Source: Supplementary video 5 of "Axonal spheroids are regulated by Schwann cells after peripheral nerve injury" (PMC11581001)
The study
The authors cut the posterior lateral line nerve of living, anaesthetised 3-day-old zebrafish larvae with a laser and film the nerve distal to the cut. They study axonal spheroids, which are calcium-rich swellings of degenerating axons, and how their surroundings affect them.

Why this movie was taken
To look at phosphatidylserine, a lipid that can act as an "eat me" signal when exposed on the outer membrane, in the injured nerve in vivo. Larvae carry HuC:jRGECO1b, a neuronal calcium indicator (shown in cyan, brighter when calcium rises), and s1101:Gal4;UAS:SecA5-YFP, in which neurons secrete YFP-tagged annexin V that binds exposed phosphatidylserine (yellow). Three stacked panels show the same field: cyan alone (top), yellow alone (middle), merge (bottom). Spinning disk confocal; anterior/posterior runs left/right and dorsal/ventral top/bottom. The clock appears to be hours:minutes after injury, 00:16 to 04:15, over 46 frames. Scale bar 20 µm.

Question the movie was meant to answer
Does phosphatidylserine labelling change along the nerve after the cut, when and where, and how does it relate in position to the calcium signal?

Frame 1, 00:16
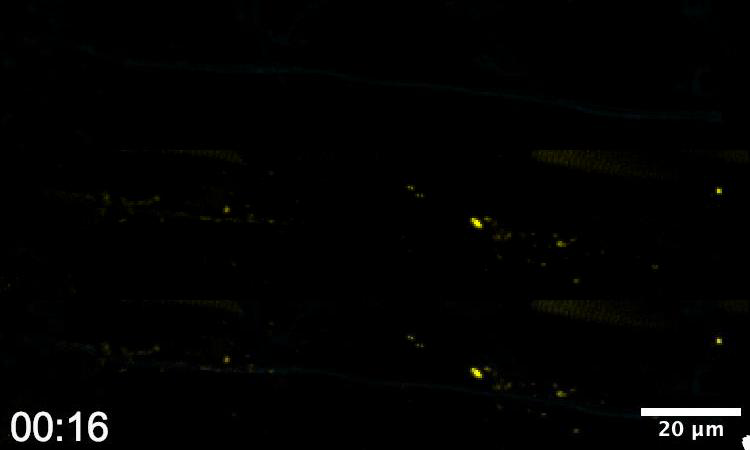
The posterior lateral line nerve is a thin bundle of sensory axons that carries signals from the hair-cell organs along the flank to a ganglion behind the ear, accompanied by Schwann cells and lying close under the skin. The laser cut has separated these distal axons from their cell bodies. In other severed axons, loss of NMNAT2 lets NAD⁺ fall and SARM1 switch on, and after a lag calcium floods in and the axon fragments. Healthy membranes keep phosphatidylserine on the inner leaflet using ATP-dependent flippases. When calcium rises or energy fails, it can reach the outer leaflet, where secreted annexin V binds it and phagocytes can recognise it.

At 16 minutes the axons appear to be still in that lag. jRGECO1b traces a dim, unbroken line without bright swellings, so calcium is low and the bundle is continuous at this resolution. Annexin V does not outline the nerve. It marks scattered puncta, some along the anterior stretch and others off to the side, including one bright spot just dorsal to the axons. These are probably debris, vesicles or secreted probe already taken up by other cells, and the textured patches at the dorsal edge are probably skin or background. They set the baseline for any later exposure.

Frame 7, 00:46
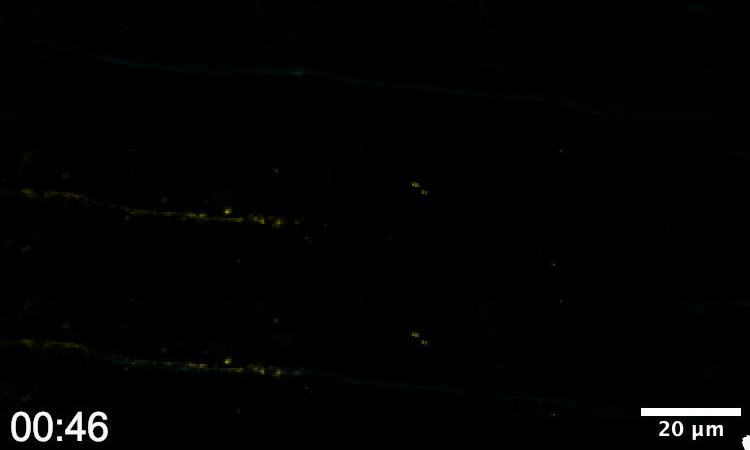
The axons' anterior stretch, the end nearer the cut, is gaining annexin V label while calcium stays low. Puncta there gradually join into a beaded line along the nerve, covering roughly the anterior 60 µm by 46 minutes. This fits phosphatidylserine reaching the outer leaflet in patches, perhaps as flippases lose ATP. So some of the anterior puncta I called debris probably belong to the nerve, although probe inside axonal vesicles or on Schwann cells would look similar.

jRGECO1b still traces a thin line without large swellings. One small, slightly brighter spot persists from about 31 minutes near the posterior limit of the label, perhaps a local calcium rise or an early swelling. The axons therefore seem not to have entered widespread calcium overload.

The off-nerve posterior puncta disappear by about 36 minutes, possibly carried off by cells. The skin signal fades and posterior jRGECO1b dims too, so focal drift may explain part of the anterior–posterior contrast.

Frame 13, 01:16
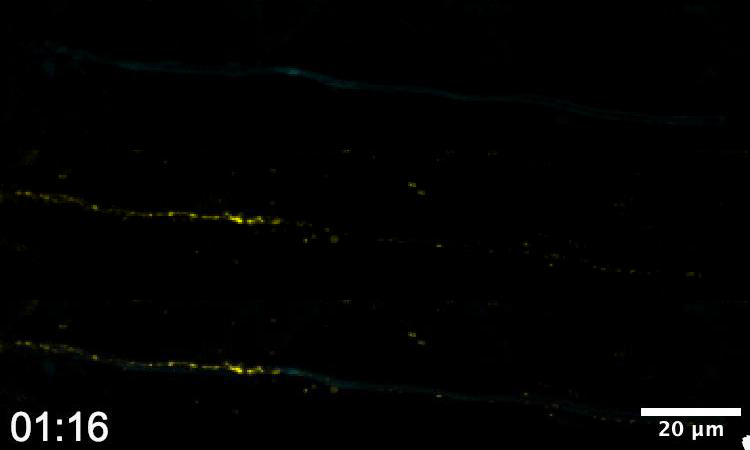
The anterior axon stretch keeps gaining annexin V without spreading steadily down the nerve. From 00:46 to 01:16 its beads brighten into a nearly continuous line, most strongly in a cluster at its posterior end, yet that end stays about 55-60 µm into the field. Phosphatidylserine is probably accumulating on membranes already exposing it, or secreted probe is still binding there. From about 01:06, faint puncta also appear along the posterior nerve, widely spaced as if exposure starts at many separate sites rather than as an advancing front. Posterior jRGECO1b strengthens too by 01:16, so returning focus may have revealed some of them.

The axons remain continuous, with calcium only slightly higher. The small jRGECO1b spot persists just posterior to the brightest annexin V cluster, so the two peaks are neighbours rather than coincident. Anterior annexin V runs along the dorsal edge of the jRGECO1b line, perhaps marking a subset of axons or adjacent Schwann cell membrane, though channel misalignment is possible. Labelling thus precedes any obvious calcium overload or fragmentation here.

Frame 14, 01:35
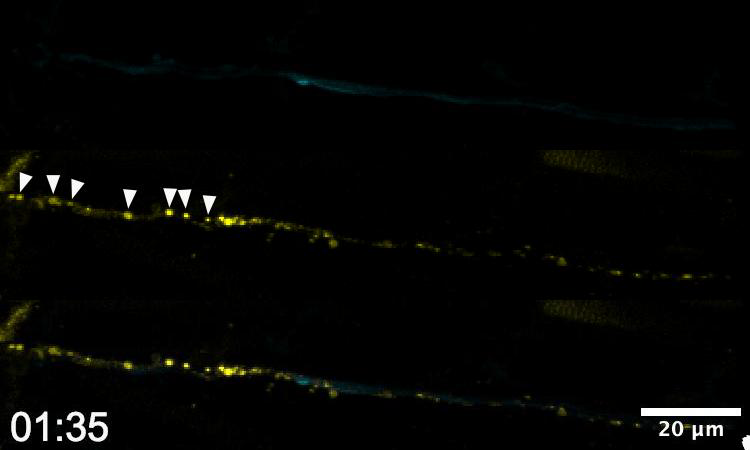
The axons now carry annexin V along nearly the whole visible nerve, but this change fell in an unfilmed 19-minute gap between 01:16 and 01:35. Total label is about 2.5 times higher, and about five times higher on the posterior nerve, where the sparse puncta have become a beaded line. Because the earlier puncta were widely spaced, filling in from scattered sites seems likelier than one advancing front, although a front could have passed unseen. jRGECO1b roughly doubles across the same gap and the skin texture returns, so refocusing may account for part of both gains.

The anterior label has gathered into discrete beads. The authors' arrowheads mark seven rounded spots joined by dimmer label, like beads on a string. The membrane may be rounding into small phosphatidylserine-exposing swellings or shedding vesicles, or nearby cells may be concentrating bound probe. The axons cannot be called fragmented from this label alone.

jRGECO1b is stronger in the middle and posterior axons but faint and patchy anteriorly. The arrowed beads have no matching calcium peaks, so they are not obviously calcium-rich spheroids. Annexin V now extends past the small calcium spot, whose peak remains posterior to the brightest label.

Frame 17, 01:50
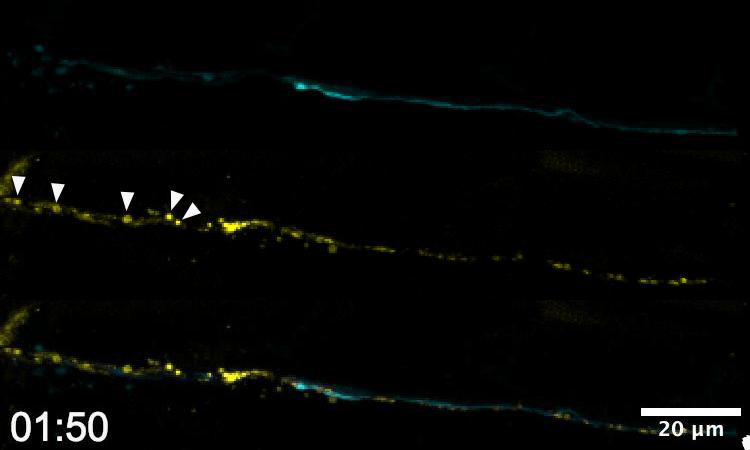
The axons now appear to be leaving the low-calcium lag. jRGECO1b climbs over successive frames through the middle and posterior nerve, most at the persistent spot and the stretch just behind it. The line also looks crisper, so better focus may contribute. The trunk remains a continuous line there, without rounded spheroids.

At the anterior end, fine jRGECO1b-positive branches become visible by 01:45, then give way to separate rounded spots by 01:50. This is probably the first fragmentation seen here, completed within about five minutes, and such speed fits calpain cutting the cytoskeleton once calcium rises. The branches could be terminals of the cut axons or other sensory neurites in the skin.

Those fragments carry little annexin V, and the brightest annexin V cluster still lies about 14 µm anterior to the calcium peak. Posterior label persists as skin texture fades, making focus a weaker explanation for it. One anterior bead shifts 1-2 µm toward its neighbour, perhaps carried by a cell or by membrane remodelling.

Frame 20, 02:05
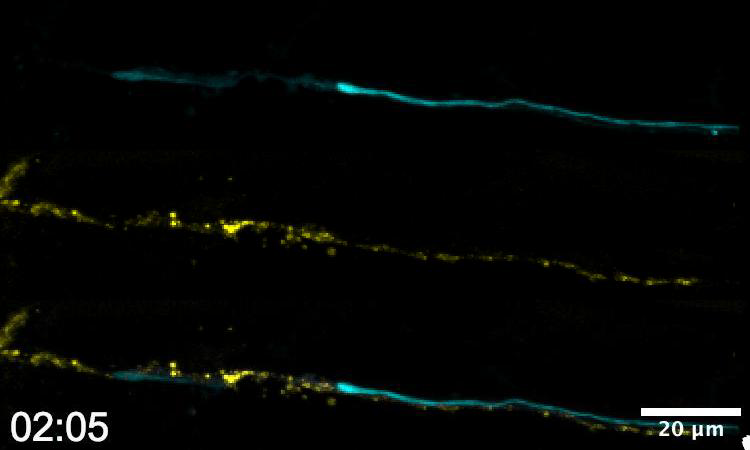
Axons in the bundle now seem to degenerate in turn, each with a short calcium surge. The jRGECO1b line of 01:50 breaks into separate spots along the posterior nerve by 01:55, and most are gone by 02:00, leaving a dim, diffuse trace. Annexin V stays sharp, so focus loss is an unlikely cause. The spots are probably short-lived spheroids or fragments that then lost calcium or indicator, perhaps through membrane rupture.

Other axons gain calcium as these fade. A broad anterior trace brightens several-fold by 02:00, and by 02:05 a brighter, continuous jRGECO1b line fills the posterior nerve. Its bend is in a different place and it runs slightly dorsal to the annexin V, so it is probably a second axon, or group of axons, entering calcium overload while still intact, rather than fragments rejoining.

Annexin V broadens just anterior to this line's blunt end, where the earlier calcium peak had been, suggesting further exposure after that surge. The thin posterior label also climbs gradually, by roughly 40-50% since 01:50, although it hardly overlaps the newly lit axon. The bead near 25 µm fades, possibly through uptake or dispersal.

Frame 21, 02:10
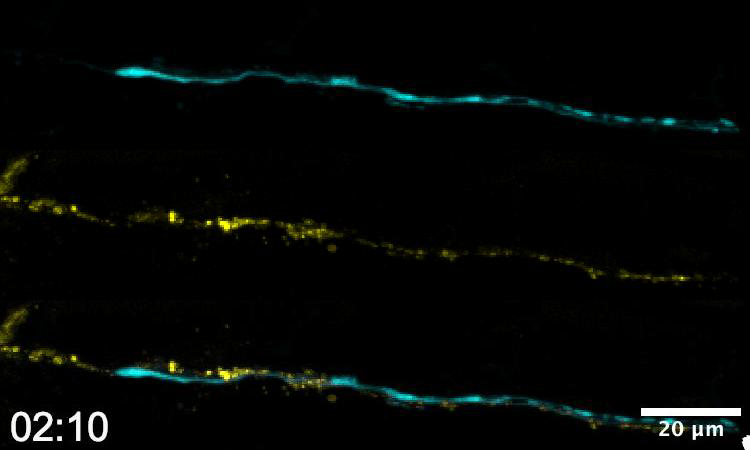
Calcium overload now involves the anterior axons, while the axon that surged at 02:05 seems to be breaking up. A dim jRGECO1b trace lay anterior to that axon's blunt end five minutes ago. It is now a bright, continuous line about 45 µm longer, ending in a swollen tip at roughly 23 µm. Because the dim trace already had this tip, it is probably another axon, or group of axons, overloading in turn, though calcium spreading forward along the same axon would look similar.

Behind it, the smooth posterior line has become uneven, with elongated bright segments, dimmer gaps and a doubled contour in places. This fits early beading or fragmentation, although overlapping axons could contribute. The blunt end has dimmed to a broader patch.

Annexin V changes little, filling in slightly just anterior to that patch. Its brightest cluster hugs the dorsal side of the newly lit axon and was there long before this surge, so it does not simply report this calcium rise. It may mark earlier-affected axons or adjacent cells.

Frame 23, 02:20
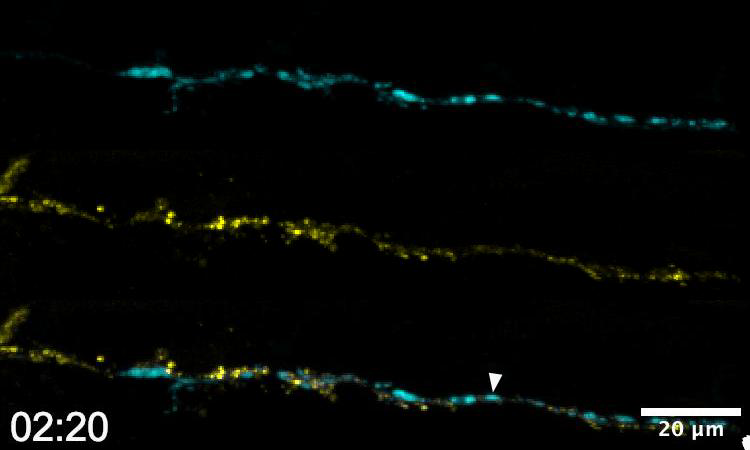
The calcium-loaded axons are now breaking into separate compartments, the posterior stretch first, and phosphatidylserine label is rising along them. By 02:15 the uneven posterior jRGECO1b line has split into bright segments while the anterior trace is still largely continuous. By 02:20 that trace is patchy too, about ten minutes after it lit up. This order supports staggered overload followed by breakdown, and the speed fits calpain severing the cytoskeleton so that membrane pinches into spheroids. Many pieces stay bright, so their membranes probably still hold calcium and indicator, unlike those that vanished by 02:00.

Annexin V on the posterior nerve increases by nearly half in these ten minutes, while the anterior label gains only about a tenth. A focus change would probably affect both, so this is likely new exposure following the posterior calcium surge. Most of it still lies ventral to the bright segments, and the body marked by the authors' arrowhead carries only dim label. Just behind the anterior cluster the two signals intermingle, perhaps from overlapping axons of different stages.

A thin ventral process also appears near the swollen anterior tip, possibly a side branch filling with calcium.

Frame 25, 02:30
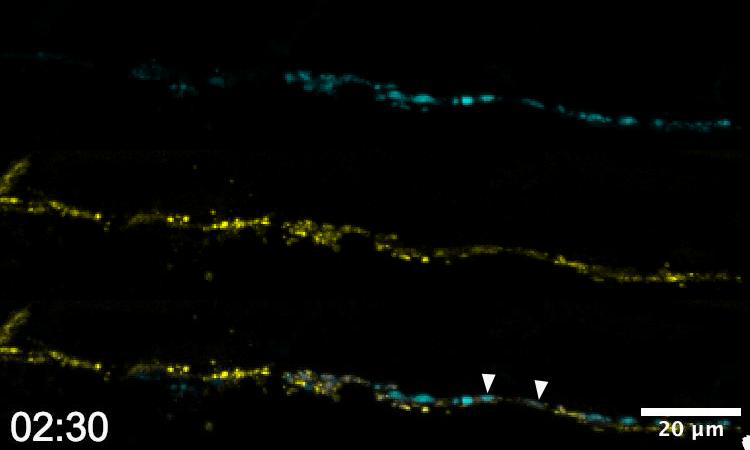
The anterior calcium-loaded axons are now rounding up and losing their signal, while the posterior fragments persist and gain phosphatidylserine label. By 02:25 the swollen anterior tip is broader, its ventral process is fragmenting and the trace behind it has separated into rounded pieces; by 02:30 only dim remnants remain. Annexin V stays sharp, so focus loss is unlikely. Membrane leakage could release indicator, though calcium clearance would also dim jRGECO1b. Annexin V barely rises over the anterior nerve, so widespread rupture exposing inner-leaflet phosphatidylserine is not obvious there.

Posterior axon segments lit up earlier yet still hold distinct, bright bodies, so signal loss does not simply follow the order of calcium rise. Annexin V there has grown by more than a third since 02:20 and has about doubled since the overload at 02:10, which fits exposure building for 10-20 minutes after calcium rises. The second arrowhead marks a dimmer body where the signals partly overlap, perhaps a spheroid beginning to expose phosphatidylserine.

An annexin V-rimmed body about 3 µm wide, dorsal to the anterior tip, disappears by 02:30. It held faint jRGECO1b, so it was probably a swollen axonal bleb or spheroid outlined by exposed phosphatidylserine, which then burst or moved away.

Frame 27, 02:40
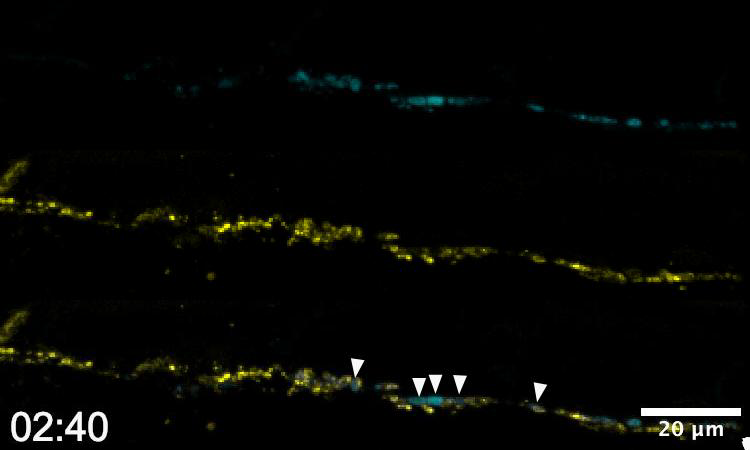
The posterior axon fragments now seem to be consolidating and losing calcium signal, with annexin V more evident around the dimmer ones. The arrowed spheroid of 02:30 is already dimmer by 02:35. By 02:40 the brightest body beside it has either moved about 6 µm anteriorly to abut its neighbour or faded while that neighbour brightened. The ventral annexin V beads hardly move, so the whole nerve did not shift; retraction of a severed piece or a phagocyte's pull could explain it. Label thins just behind them, leaving a clearer gap.

The brightest bodies still carry little annexin V, whereas the dim posterior body and the newly marked one at the rear edge of the mid-nerve cluster mingle with or abut it. This fits spheroids exposing phosphatidylserine as calcium signal declines, but crowded neighbouring membranes could give the same overlap.

Anterior jRGECO1b remnants fade further. Annexin V there rearranges, losing some beads and filling other gaps, so exposed membrane is probably being remodelled or moved.

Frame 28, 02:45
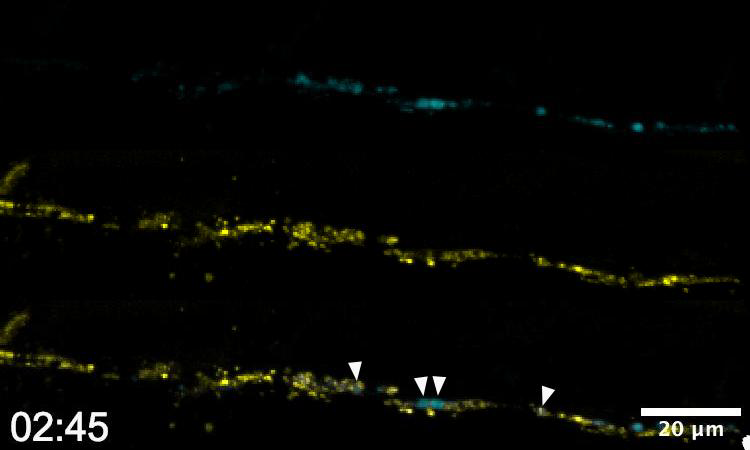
The posterior axon fragments continue to round up while phosphatidylserine label keeps building around them. The dim body just behind the bright mid-nerve pair, arrowed at 02:40, has not vanished by 02:45. A small jRGECO1b-positive piece still abuts the pair's rear side, and annexin V over the same stretch grows by about a fifth. So exposure near this fragment rises before its calcium signal is lost, though the membrane carrying the label could belong to a neighbour.

The bright pair loses most of its dim flanking trace and becomes more compact, still with little annexin V on it. The isolated body farther back changes from an elongated streak to a compact dot about 2 µm across, and annexin V at its position also strengthens. Rounding like this fits cytoskeletal loss, which lets membrane tension pull fragments into spheres.

Label rises by about a tenth on the anterior nerve too, and a gain shared along the nerve within one frame could partly be focus. Over the longer run the gain is mainly posterior: that label is now nearly three times its level at the 02:10 calcium overload.

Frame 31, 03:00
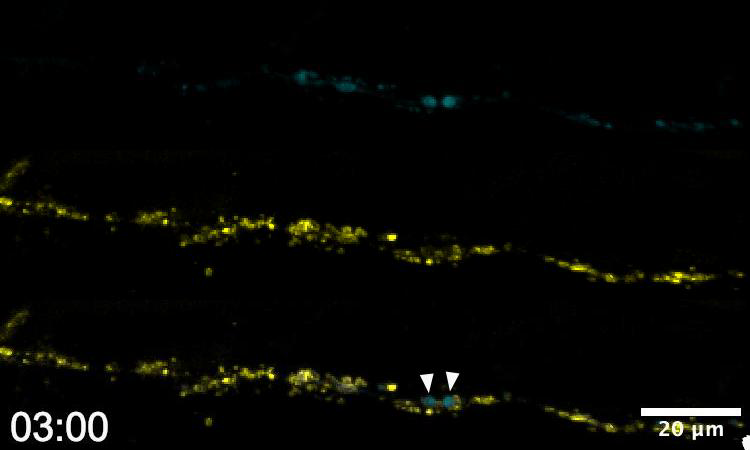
The mid-nerve axon fragments are finishing their conversion into separate spheroids, and phosphatidylserine exposure on the posterior nerve is levelling off. The bright pair, almost merged at 02:45, resolves into two smooth jRGECO1b-positive spheres about 4 µm apart, as expected when the membrane bridge between compartments thins or severs. Their centres carry little annexin V, but label curves around the posterior one's rear side, and from 02:55 a faint ring outlines the anterior one. These calcium-rich spheroids therefore probably expose a little phosphatidylserine on their surface, or are wrapped by membrane that does.

The body at the rear of the mid-nerve cluster shows clearer overlap. It rounds up by 02:55 with both signals present, then flattens into a broader patch by 03:00, so exposure does not require complete loss of calcium signal.

Farther back, a compact dot vanishes by 02:50 and the arrowed body by 03:00, without a local annexin V gain; the latter's adjacent label also dims. Rupture, dispersal or uptake by an unlabelled phagocyte could explain the loss. Posterior label peaks near 02:55 at about three times its 02:10 level, with half of that rise reached by about 02:30.

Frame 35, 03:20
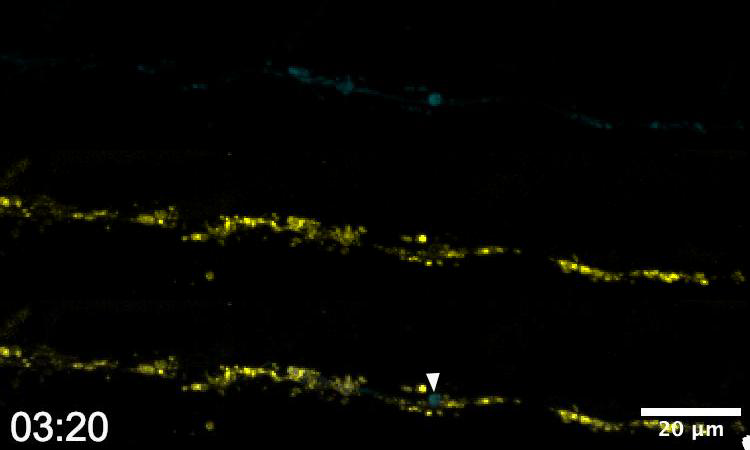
One of the two calcium-rich mid-nerve spheroids has been lost within about five minutes, while its neighbour persists. By 03:05 the pair separates to about 5.5 µm and the posterior sphere, now smaller, overlaps annexin V; by 03:10 its jRGECO1b is gone. It had moved into label already present behind it, so exposure on its own surface is plausible but unproven. Rupture or uptake would suit this abrupt loss, although fusion with its neighbour cannot be excluded. The survivor stays round and bright with little annexin V over its centre, so spheroids have quite different lifetimes.

A bright annexin V-positive body just dorsal to the pair moves about 5 µm posteriorly between 03:05 and 03:10, with a faint jRGECO1b fragment beside it. Nearby label stays put, so an unlabelled phagocyte may be carrying or pulling axonal debris.

The mid-nerve cluster loses some calcium signal without a clear annexin V gain. A faint jRGECO1b thread reaching the surviving spheroid suggests some neurites remain continuous.

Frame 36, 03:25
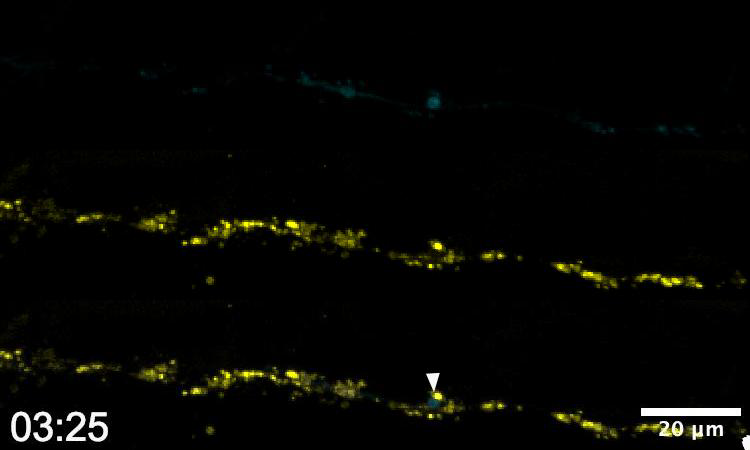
The surviving calcium-rich spheroid now has a phosphatidylserine-positive body against its dorsal side, and this contact probably comes from movement rather than new exposure on the spheroid. The bright annexin V body that lay just anterior and dorsal to it at 03:20 shifts about 3 µm posteriorly by 03:25, well beyond the sub-micrometre ventral drift of the whole nerve. The faint jRGECO1b fragment beside it is no longer there, and a small jRGECO1b bump now sits on the spheroid where the annexin V body touches it. The two probably travelled together, which supports axonal debris being carried or pulled by an unlabelled phagocyte, though a bud from the spheroid could look the same.

The spheroid itself stays round, with little annexin V over its centre, so it probably still holds its membrane and calcium.

The anterior part of the mid-nerve cluster loses more jRGECO1b, while annexin V there mostly regroups. Just behind the spheroid, a gap opens in the annexin V line, suggesting that exposed membrane is also being moved or removed.

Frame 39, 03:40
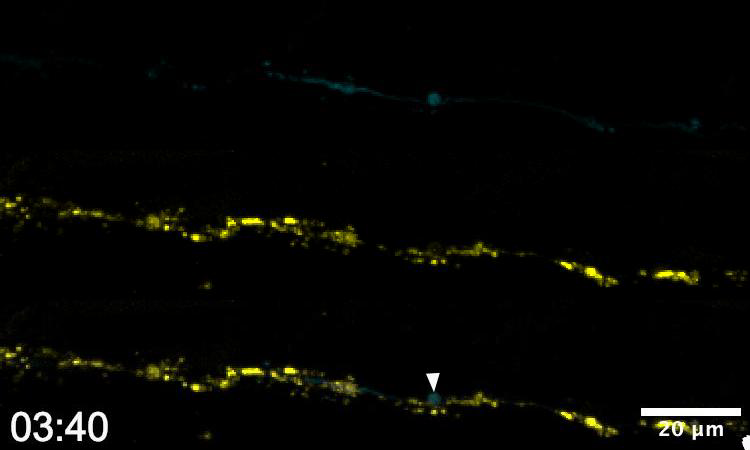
A still-continuous neurite is probably entering a late calcium rise among axons that have already broken up. The jRGECO1b thread strengthens from 03:35 and by 03:40 runs unbroken from the mid-nerve cluster to the surviving spheroid, continuing faintly to the posterior bodies. This supports staggered degeneration, although better focus could also reveal a thin process. Whether the spheroid belongs to this neurite or merely lies against it is unclear.

The phosphatidylserine-positive body touching the spheroid shifts slightly anteriorly by 03:30 and is gone by 03:35. The spheroid stays round and calcium-rich, so the contact did not destroy it; a phagocyte may have carried the body off, or it may have burst. With the body gone, the faint annexin V ring around the spheroid is plain again. It is no brighter than before the contact, so it did not come from the lost body and probably reports slight, stable exposure on the spheroid or membrane wrapped closely around it.

The annexin V gap just behind the spheroid closes as label regroups. Yet the mid-nerve stretch as a whole has lost about a fifth of its label since 03:25, so exposed membrane is probably also being removed.

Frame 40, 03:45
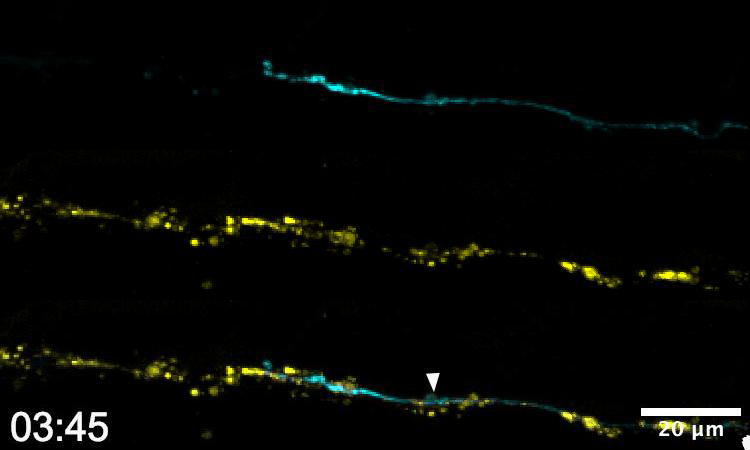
A late-surviving axon has now entered clear calcium overload, more than 1.5 hours after its neighbours lit up around 02:05. The faint jRGECO1b thread of 03:40 becomes a bright, unbroken line within five minutes, from a hooked anterior tip to the rear edge of the field, and is brightest in its anterior third. Annexin V is no sharper or brighter, so better focus is an unlikely cause. This supports staggered, axon-by-axon degeneration. Phosphatidylserine label barely changes along this axon, so its calcium rise comes without immediate new exposure.

The arrowed spheroid does not share the surge. Its jRGECO1b stays at about the level of 03:40, so it now looks like a dim bump on the dorsal side of the brightening line only because the axon beside it has become much brighter. It is therefore probably a sealed fragment of an earlier-degenerating axon that merely lies against this one. Its faint annexin V ring is unchanged, so slight phosphatidylserine exposure goes together with a retained calcium signal, and neither rupture nor uptake is evident so far.

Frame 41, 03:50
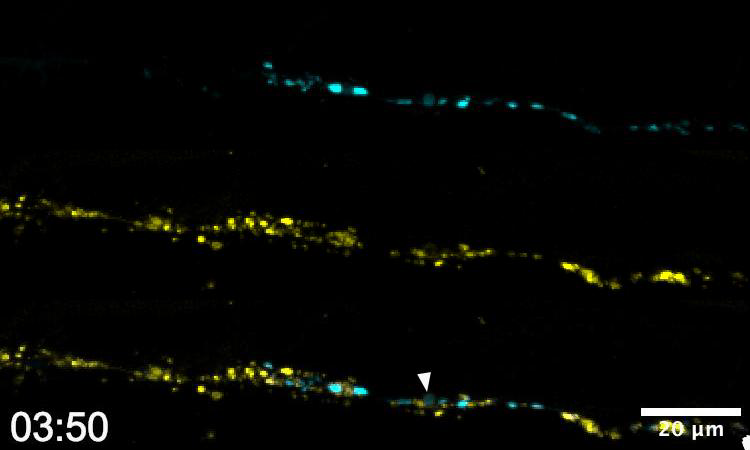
The late-surviving axon has fragmented along its whole visible length, about 95 µm, within five minutes of its bright calcium surge. The unbroken jRGECO1b line of 03:45 is now a row of separate bodies and short segments, with no progression visible at this frame interval. Near-simultaneous breakup fits calcium-activated calpain severing the cytoskeleton at many sites, after which membrane tension pinches the axon into compartments. Two bodies about 5 µm apart in the mid-nerve cluster are brightest, so they probably retain sealed membrane and high calcium; the pieces nearer the anterior tip are small and dim. Between the two lies the older annexin V patch, with only weak jRGECO1b.

These new fragments gain little annexin V, so here calcium overload and fragmentation both precede any obvious new phosphatidylserine exposure. Just anterior, an existing annexin V-positive bar splits into beads, probably remodelling of membrane already labelled.

The arrowed spheroid keeps its round shape, its jRGECO1b level and its faint annexin V ring while the axon beside it breaks. This supports its being a separate, earlier-formed body whose membrane is still sealed.

